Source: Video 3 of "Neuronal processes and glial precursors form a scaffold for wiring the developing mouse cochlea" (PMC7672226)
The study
The authors image spiral ganglion neurons (SGNs) in fixed tissue and in live embryonic mouse cochlear explants, to learn how their peripheral processes grow from the ganglion through the surrounding tissue toward the organ of Corti.

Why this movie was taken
It is one of three regional examples (R1 next to the ganglion, R2 in the developing osseous spiral lamina, R3 near the organ of Corti). This one is R2, 50-100 µm from the ganglion border, in an untreated explant at about E15. Genotype Bhlhb5Cre;Ai14: SGNs are labelled in bulk with tdTomato, apparently shown here in inverted grey, so dark means labelled. Other cell types, such as glia and mesenchyme, are not separately marked. A title card precedes a single panel. Confocal stacks were taken every 7-14 min at 37 °C; the printed clock appears to be hh:mm and reads 07:42 at the end. A scale bar is drawn, but its length is not stated for this movie (10 µm in related figure panels). Image orientation is not stated.

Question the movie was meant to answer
How do SGN peripheral processes move and change shape over time in this region?

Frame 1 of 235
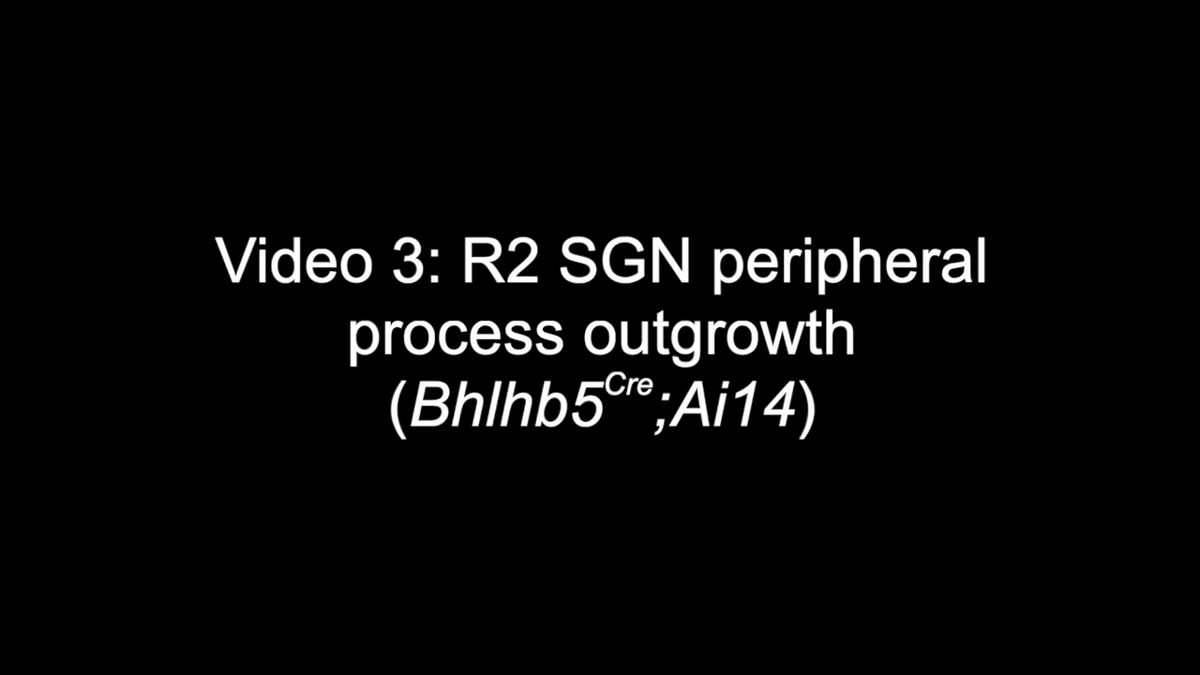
Spiral ganglion neurons are the bipolar sensory neurons that will carry sound information from cochlear hair cells to the brainstem. Each sends a central process toward the cochlear nucleus and a peripheral process outward to the organ of Corti. At about E15 many peripheral processes are still travelling. Each is led by a growth cone, where actin-driven filopodia and lamellipodia sample the surroundings while microtubules advance behind to consolidate the new shaft. On the way they cross mesenchyme, the future osseous spiral lamina, in company with glial precursors, and in older cochleae they are gathered there into radial bundles. Work on other nerves suggests that a late-growing process can follow earlier axons, glia or matrix, and that contact with each changes its speed and straightness.

This movie probes the middle of that route, 50-100 µm beyond the ganglion, in an untreated explant. Bhlhb5Cre;Ai14 fills the neurons with cytosolic tdTomato, so it reports their shape but not their cytoskeleton, and any glial or mesenchymal partner stays unseen. Bulk labelling may also hide single processes inside a bundle.

The frame is only a title card naming the region and genotype, so it says nothing yet about the state of the processes.

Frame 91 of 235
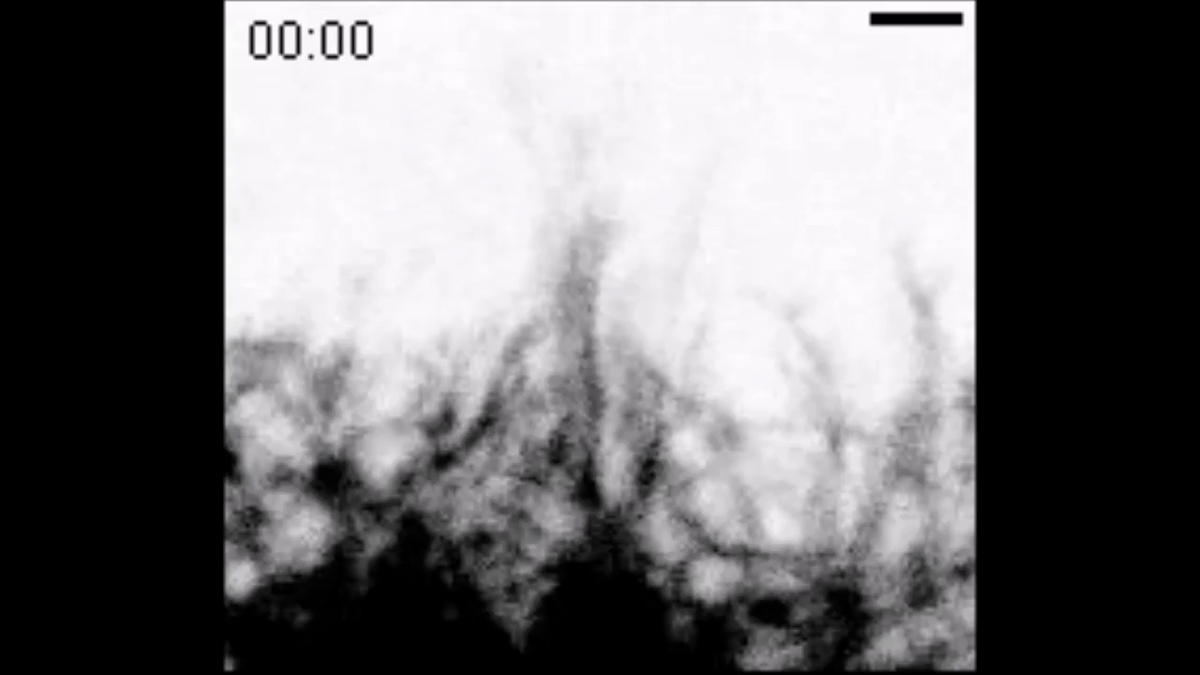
At the start of imaging, the peripheral processes are part-way through their crossing: a densely labelled mass breaks up into separate strands that reach into almost unlabelled tissue. I take the dense side to face the ganglion, so outgrowth would run toward the sparse side, though only movement can confirm this.

The neurites are not advancing as an even front. Several converge into one thick central strand that leads the rest, with oblique strands leaning toward it and thinner, isolated ones to the side. This suggests that bundling is already under way, perhaps through adhesion between axons or shared glial tracks. Fainter strands ahead may be single pioneers or processes partly out of focus.

Among the neurites lie rounded unlabelled spaces, with processes skirting them. They are probably mesenchymal or glial cell bodies (about 7 µm across if the bar is 10 µm), obstacles or partners that growth cones must get around. A single time point cannot tell growing tips from stalled ones.

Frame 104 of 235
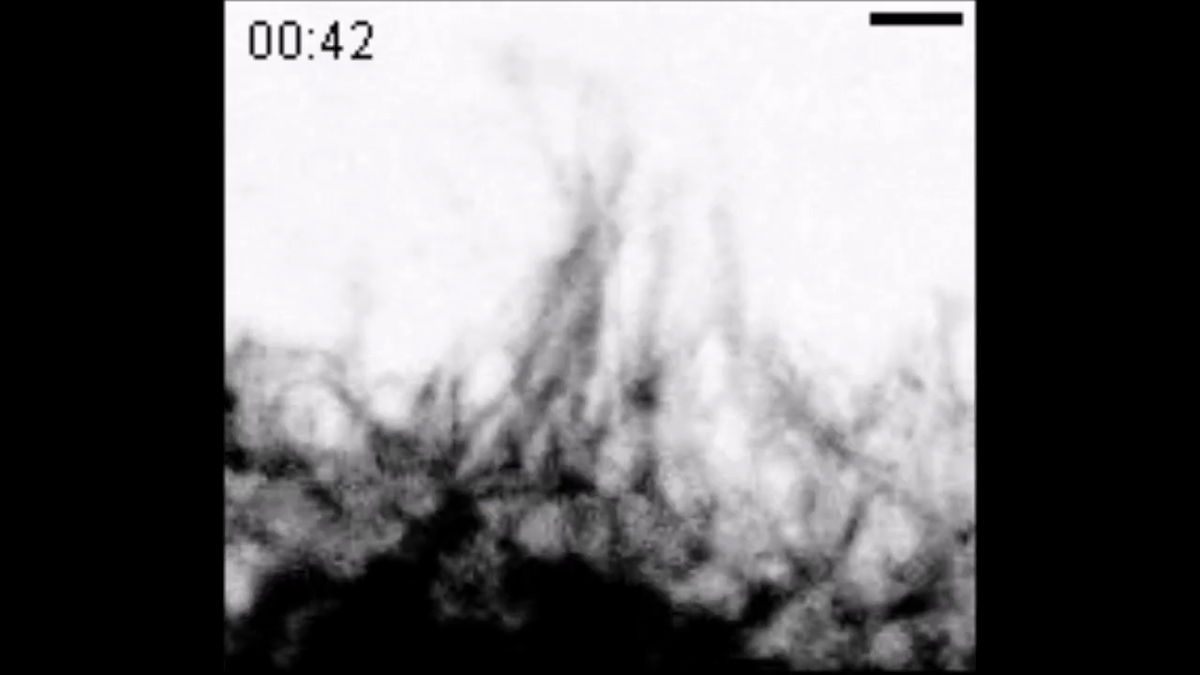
Over these 42 minutes the neurites rearrange sideways more than they advance. The oblique strands beside the central bundle close up against it within the first half hour, and the bundle then resolves into several fine, nearly parallel processes sharing one apex. This supports bundling by convergence. Zippering through axon-axon adhesion could produce it, but so could a shared, unlabelled glial track pulling the shafts together.

Beyond the apex the processes part again into faint, diverging tips, probably growth cones or pioneers sampling separate paths. The thick part of the bundle has hardly moved outward, so I cannot yet give an extension rate. On its flank, two slender processes now stand apart and run roughly parallel to it, while the isolated strand farther along has faded, by retraction or by leaving the focal plane.

The unlabelled spaces change shape and place between time points, suggesting that the cells filling them also move, though slight focal drift could contribute.

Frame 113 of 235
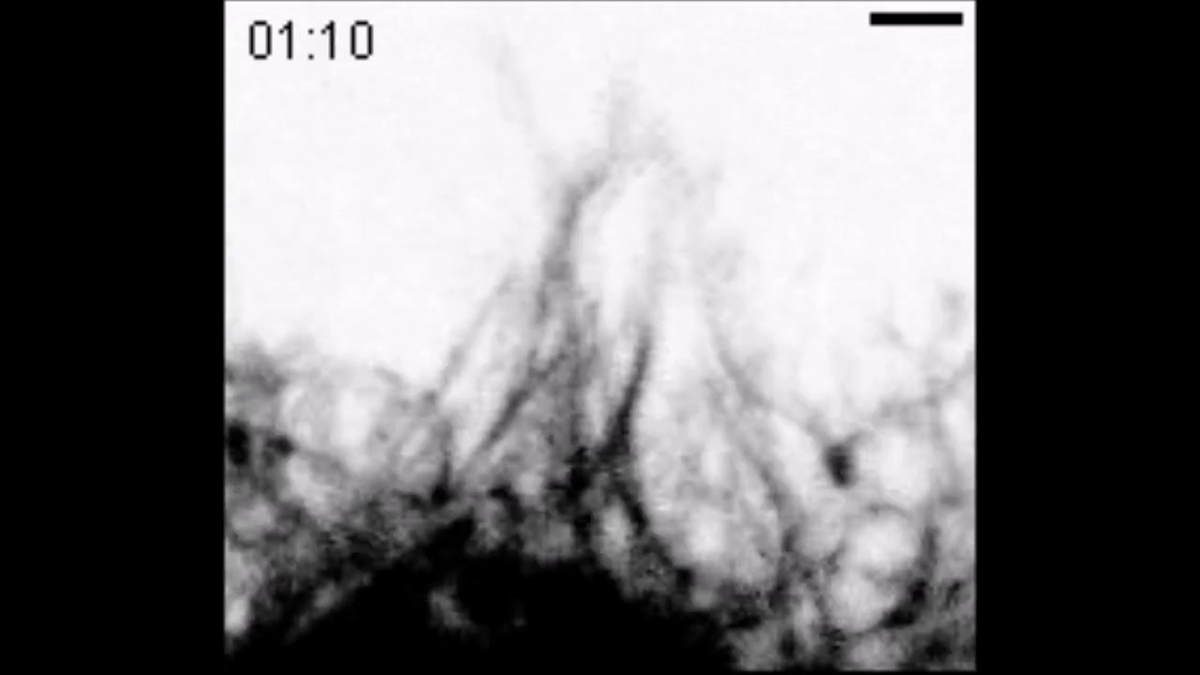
The neurites now join at their outer ends while separating closer to the ganglion. Over 28 minutes, the distal part of the central bundle narrows into a compact strand that bends toward its flank neighbours, which lean in to meet it, so the processes arch around long unlabelled gaps. Behind this meeting zone, the oblique strands stand apart again, so the closing-up I described earlier was not lasting, and these contacts look reversible.

Tip adhesion plus tension in the shafts could draw processes together this way; in olfactory explants, axon shafts zip and unzip at 0.3-2 µm per minute as adhesion competes with tension (PMC5478281), fast enough to fit between two time points here. Unlabelled glia or mesenchymal cells could equally fill the gaps and wedge the shafts apart.

The label in the bundle's apex reaches only about 2-4 µm farther out, if the bar is 10 µm, and faint tips extend beyond it, so outward progress is still small. The flank process thickens near its base, perhaps because another neurite has joined it. A compact labelled swelling appears farther to the side, within the dense fringe, possibly a growth cone or varicosity.

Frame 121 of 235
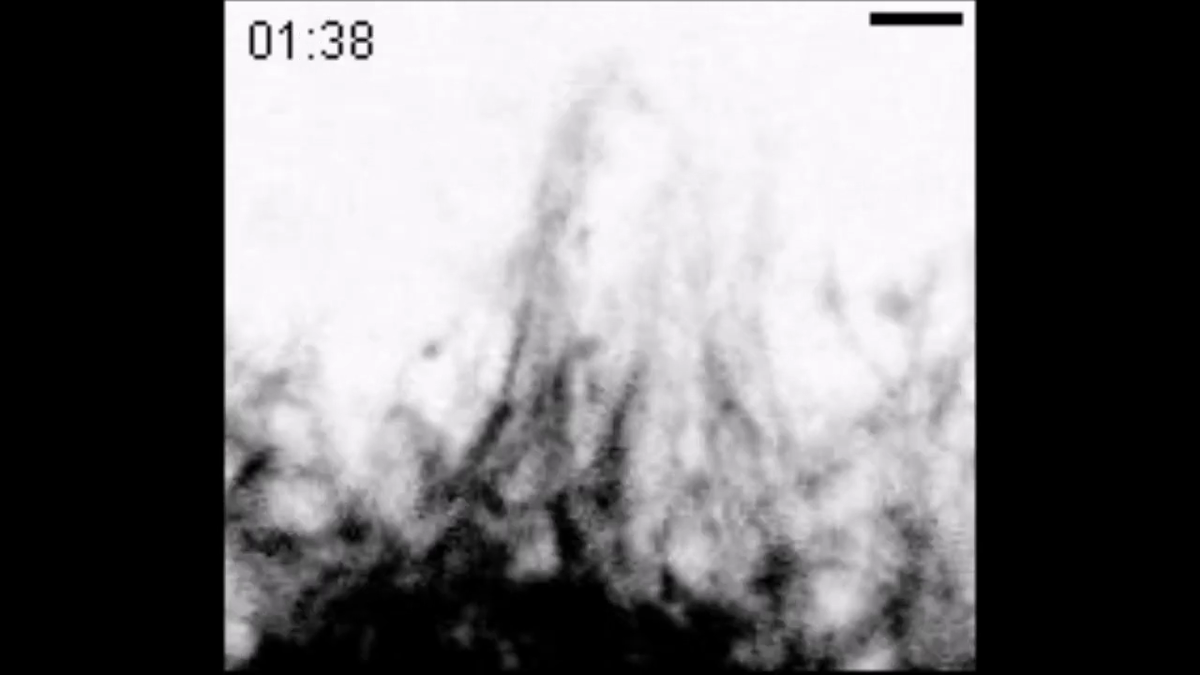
The central bundle straightens and settles along a path that fainter tips had already explored. Compared at equal label strength, its shaft gains only about 2-3 µm, mostly by 01:24 (if the bar is 10 µm), and the pale strand ahead of it was already standing there. By 01:38 the shaft is straighter but paler, so what changes is mainly its course, not its reach. Following shafts or widening of the pioneer could put tdTomato on that line, so this is not a measure of growth cone speed. The other faint tip, which diverged to the side, is gone by the first 14 minutes, perhaps retracted or out of focus.

As the bundle straightens, the arch that joined it to its neighbours largely opens. Those flank processes now run outward as several faint, roughly parallel strands, so the earlier distal joining was mostly transient or a projection overlap. On the opposite flank, a thin process bows around an unlabelled space and then mostly fades, leaving a small labelled spot, possibly a varicosity or fragment.

The swelling seen in the lateral fringe is gone by 01:24, so it was short-lived or left focus. By 01:38 two other faint tips stand farther out on that flank. The overall paler shafts suggest some focal drift.

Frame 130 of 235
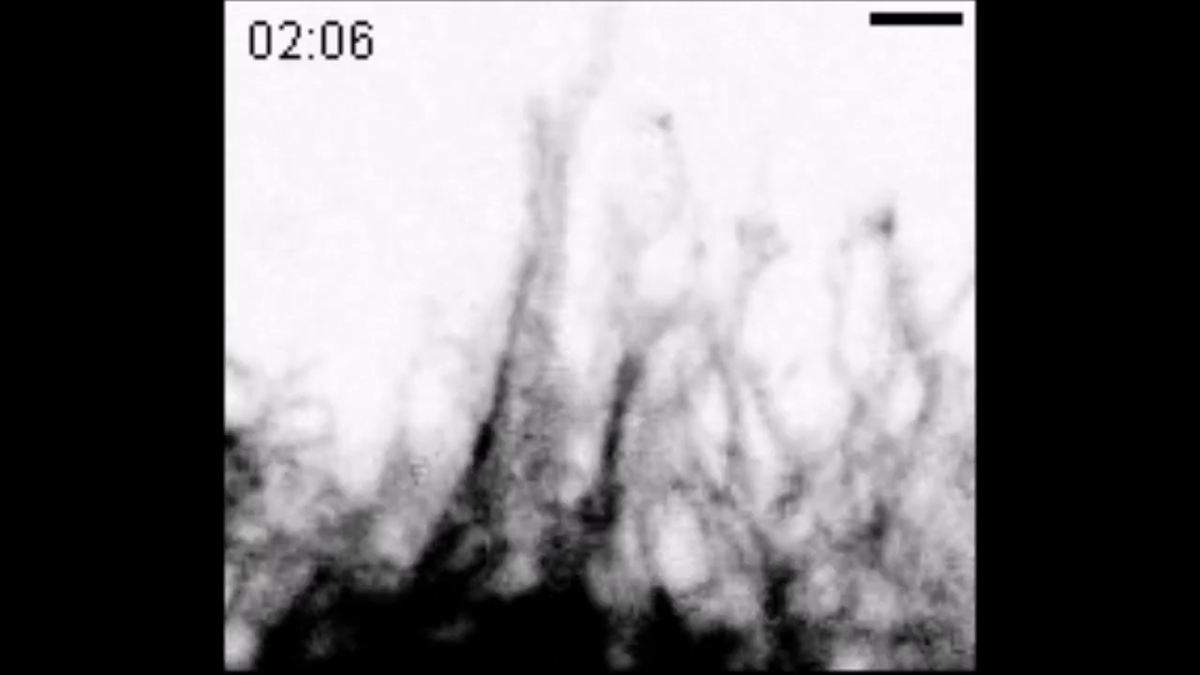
Individual growth cones are now advancing along separate paths, at different paces. One of the faint tips on the outer flank behaves like a growth cone: it moves about 8-9 µm outward in 28 minutes (if the bar is 10 µm), mostly in the second half, with a thin shaft trailing behind. It stands far ahead of where the earlier lateral swelling lay, so I cannot say that the two are the same structure. Its neighbour shows a compact tip at the midpoint, then broadens and slips back, as growth cones often do when they pause to sample.

The central leader steps outward twice and leaves the field, gaining at least 6 µm. Behind it the bundle forks, and a labelled swelling has moved up to the blunt arm, probably a follower on the same shaft.

The labelled fringe nearest the ganglion is meanwhile slipping back, by about 6 µm since the start. A drifting explant, or tissue drawing in, would do this; either way the tips gain more relative to their bases than the field shows.

The shafts are rearranged too: the bundle's leading edge straightens, and the flank processes splay around oval unlabelled spaces, probably cells. A thick process between them barely extends. Sharper focus may reveal some of the thin shafts.

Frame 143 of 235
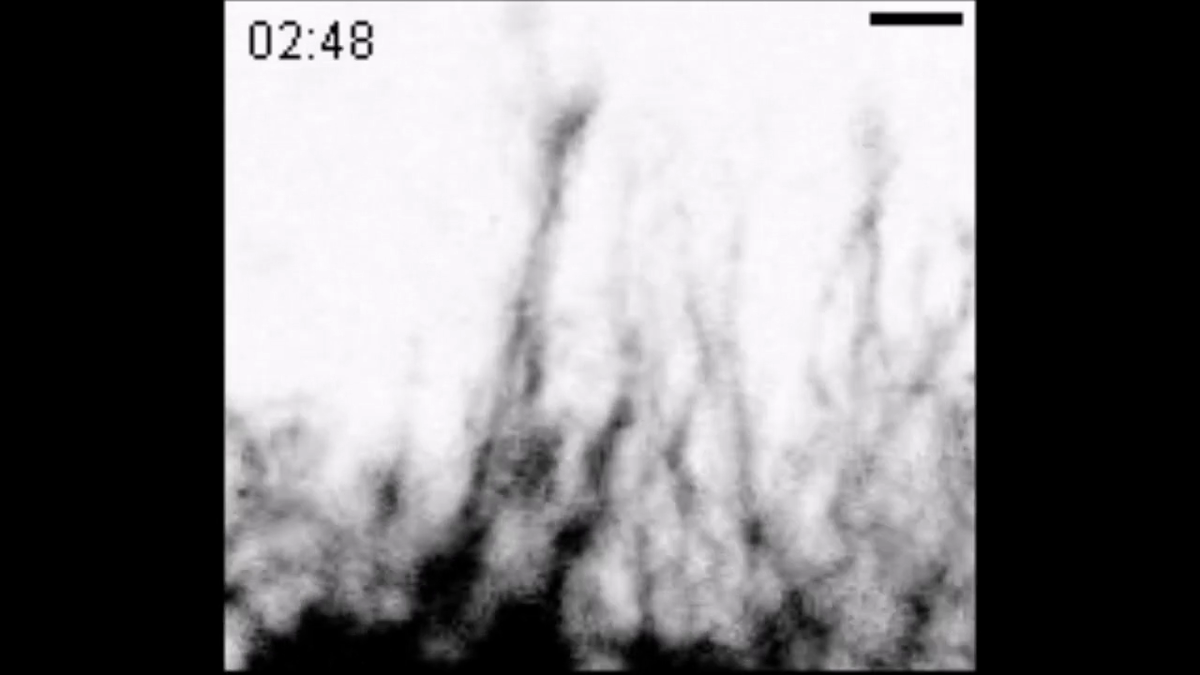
The flank processes are straightening into a more radial, parallel array while individual tips advance or withdraw independently. The outer growth cone keeps going, covering about 9-11 µm in 42 minutes (if the bar is 10 µm), fastest in the first 14. Its compact tip turns broad and pale as its shaft straightens, as when a growth cone spreads to explore. Most oval gaps among its neighbours give way to thin, near-parallel shafts. Tension or shared guidance could align them, or the cells between may have moved; focus may contribute.

In the central bundle, the blunt arm's swelling creeps outward a few micrometres and tilts toward the path of the earlier leader, whose strand fades as another faint one appears on the opposite side. This fits a follower choosing between paths.

The thick neighbouring process bends, and its dense end drops back roughly 5 µm. About half of that is shared by the whole labelled fringe, which slips some 3 µm toward the ganglion in the same time, and a paler strand remains ahead of the dense end at 02:48, so true retraction is small or doubtful. Beside it, a patchy labelled mass gathers into a rounded form about 8 µm wide, perhaps tangled neurites or a neuronal soma.

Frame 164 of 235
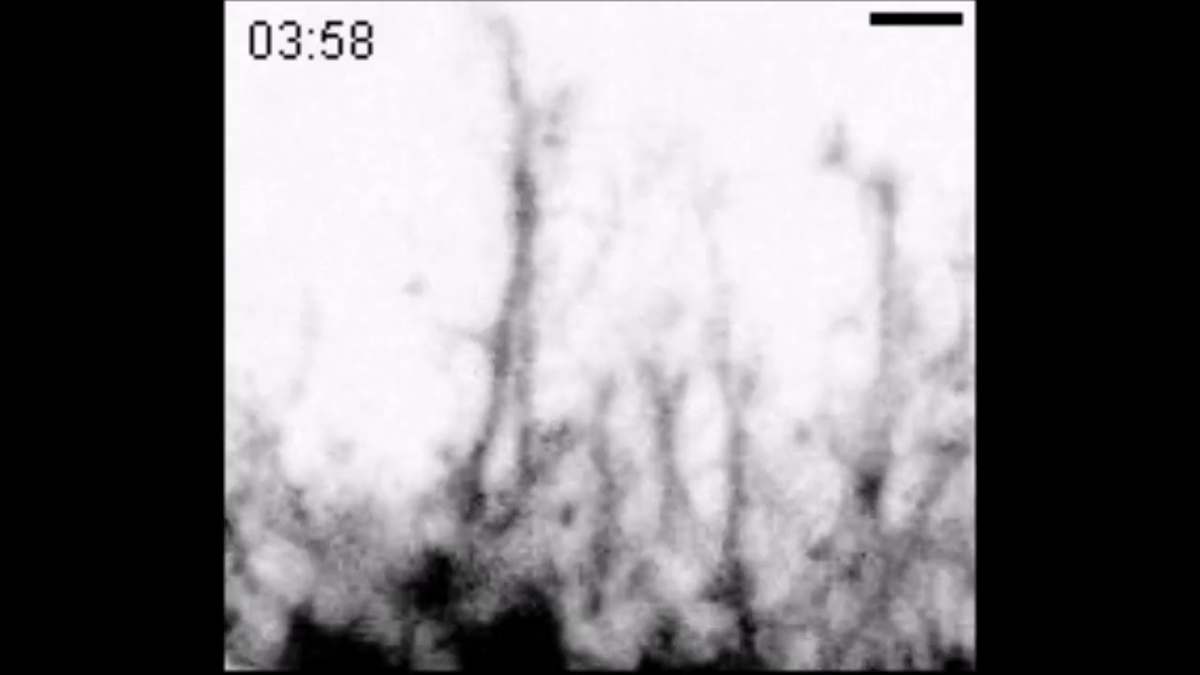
The processes are choosing routes, and the leading tips turn and withdraw more than they gain. The outer growth cone stops going straight: by 03:16 it has swung about 9 µm toward the central bundle (if the bar is 10 µm), and it creeps slightly farther by 03:30. By 03:44 that arc is largely gone and a compact tip sits back on the original axis, with only a faint spot left near the arc's old end; by 03:58 a short side projection reappears. Collapse and renewed sampling would explain this, though part of the arc may have left focus.

In the central bundle, the blunt arm shrinks to a faint side branch, while label strengthens along the strand that had appeared on the opposite side, away from the earlier leader's path. Followers probably joined this newer strand, so the bundle has switched route rather than filled in behind its first leader. Short side protrusions from the shaft appear and change between time points.

The rounded mass unfolds into an oblique process by 03:16, favouring tangled neurites over the soma I suggested; the bundle later has two roots around an unlabelled gap. Oval spaces reopen between the flank processes, so their parallel alignment did not last.

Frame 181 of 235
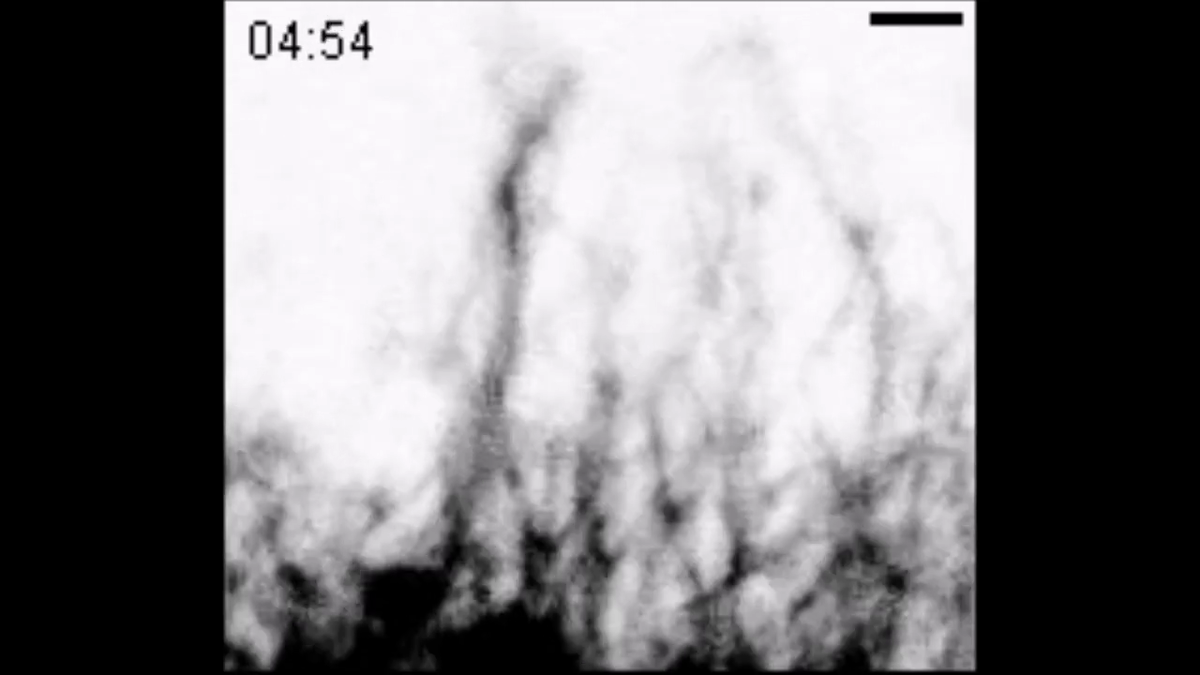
The outer growth cone commits to its turn, and its shaft then realigns behind it. The side projection I noted at 03:58 becomes the leading process: it gains about 6 µm by 04:12 (if the bar is 10 µm), slows until 04:40, and a very faint tip stands about 6 µm farther out at 04:54. The sharp elbow, marked by a denser swelling, slips about 8 µm toward the ganglion by 04:40, then moves inward and partly back out, straightening into an oblique shaft. The labelled fringe also slips about 3 µm toward the ganglion in this interval, so tissue movement explains part of the shift; tension pulling the bend short may explain the rest.

The central bundle loosens into several fine shafts with brush-like ends by 04:26, then compacts again, so its cohesion is dynamic. Label returns to the side branch nearer the flank processes, while the strand that had taken over by 03:58 weakens. The route choice I described earlier was therefore not final, although focus may exaggerate the switch.

Between them, a flank process with a blunt tip advances about 7 µm by 04:40, then stalls. Fine oblique strands appear at 04:26 and soon fade, perhaps brief exploration.

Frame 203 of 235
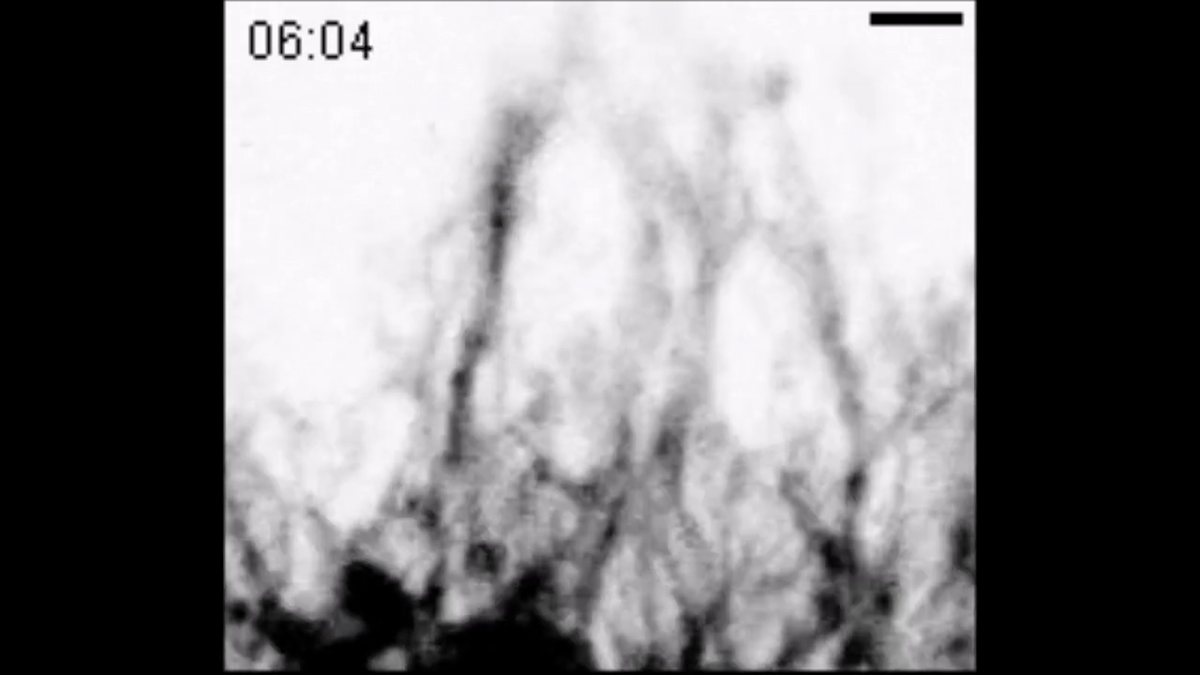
The middle processes extend and meet their neighbours on both sides, while the central bundle sways at its tip without lasting gain. One middle process, already faint at 04:40 and nearer the outer flank than the stalled blunt one, gains label and reaches about 10 µm farther by 05:22 (if the bar is 10 µm), then gains little more and splays. The stalled process does not extend; it merges into the fringe by 05:22.

On the outer flank, a compact tip visible from 05:22 advances about 13 µm by 06:04, heading toward where the very faint tip stood at 04:54. Either that tip withdrew and regrew, or a follower is using its path. From 05:22 strands from this flank and the middle processes form an arch around a long unlabelled space. The arch outlasts several time points, so contact is plausible, though projection overlap remains possible.

The bundle's apex leans toward the middle processes from 05:22 to 05:50, with a fainter arch bridging them, then its label draws back into a blunt, straighter end at 06:04. Its shaft slims, kinks near its root by 05:36, then straightens as its base shifts sideways. An oblique root visible from 05:08 to 05:50 frames a rounded gap, then breaks up. Changing tension or moving unlabelled cells could remodel these roots.

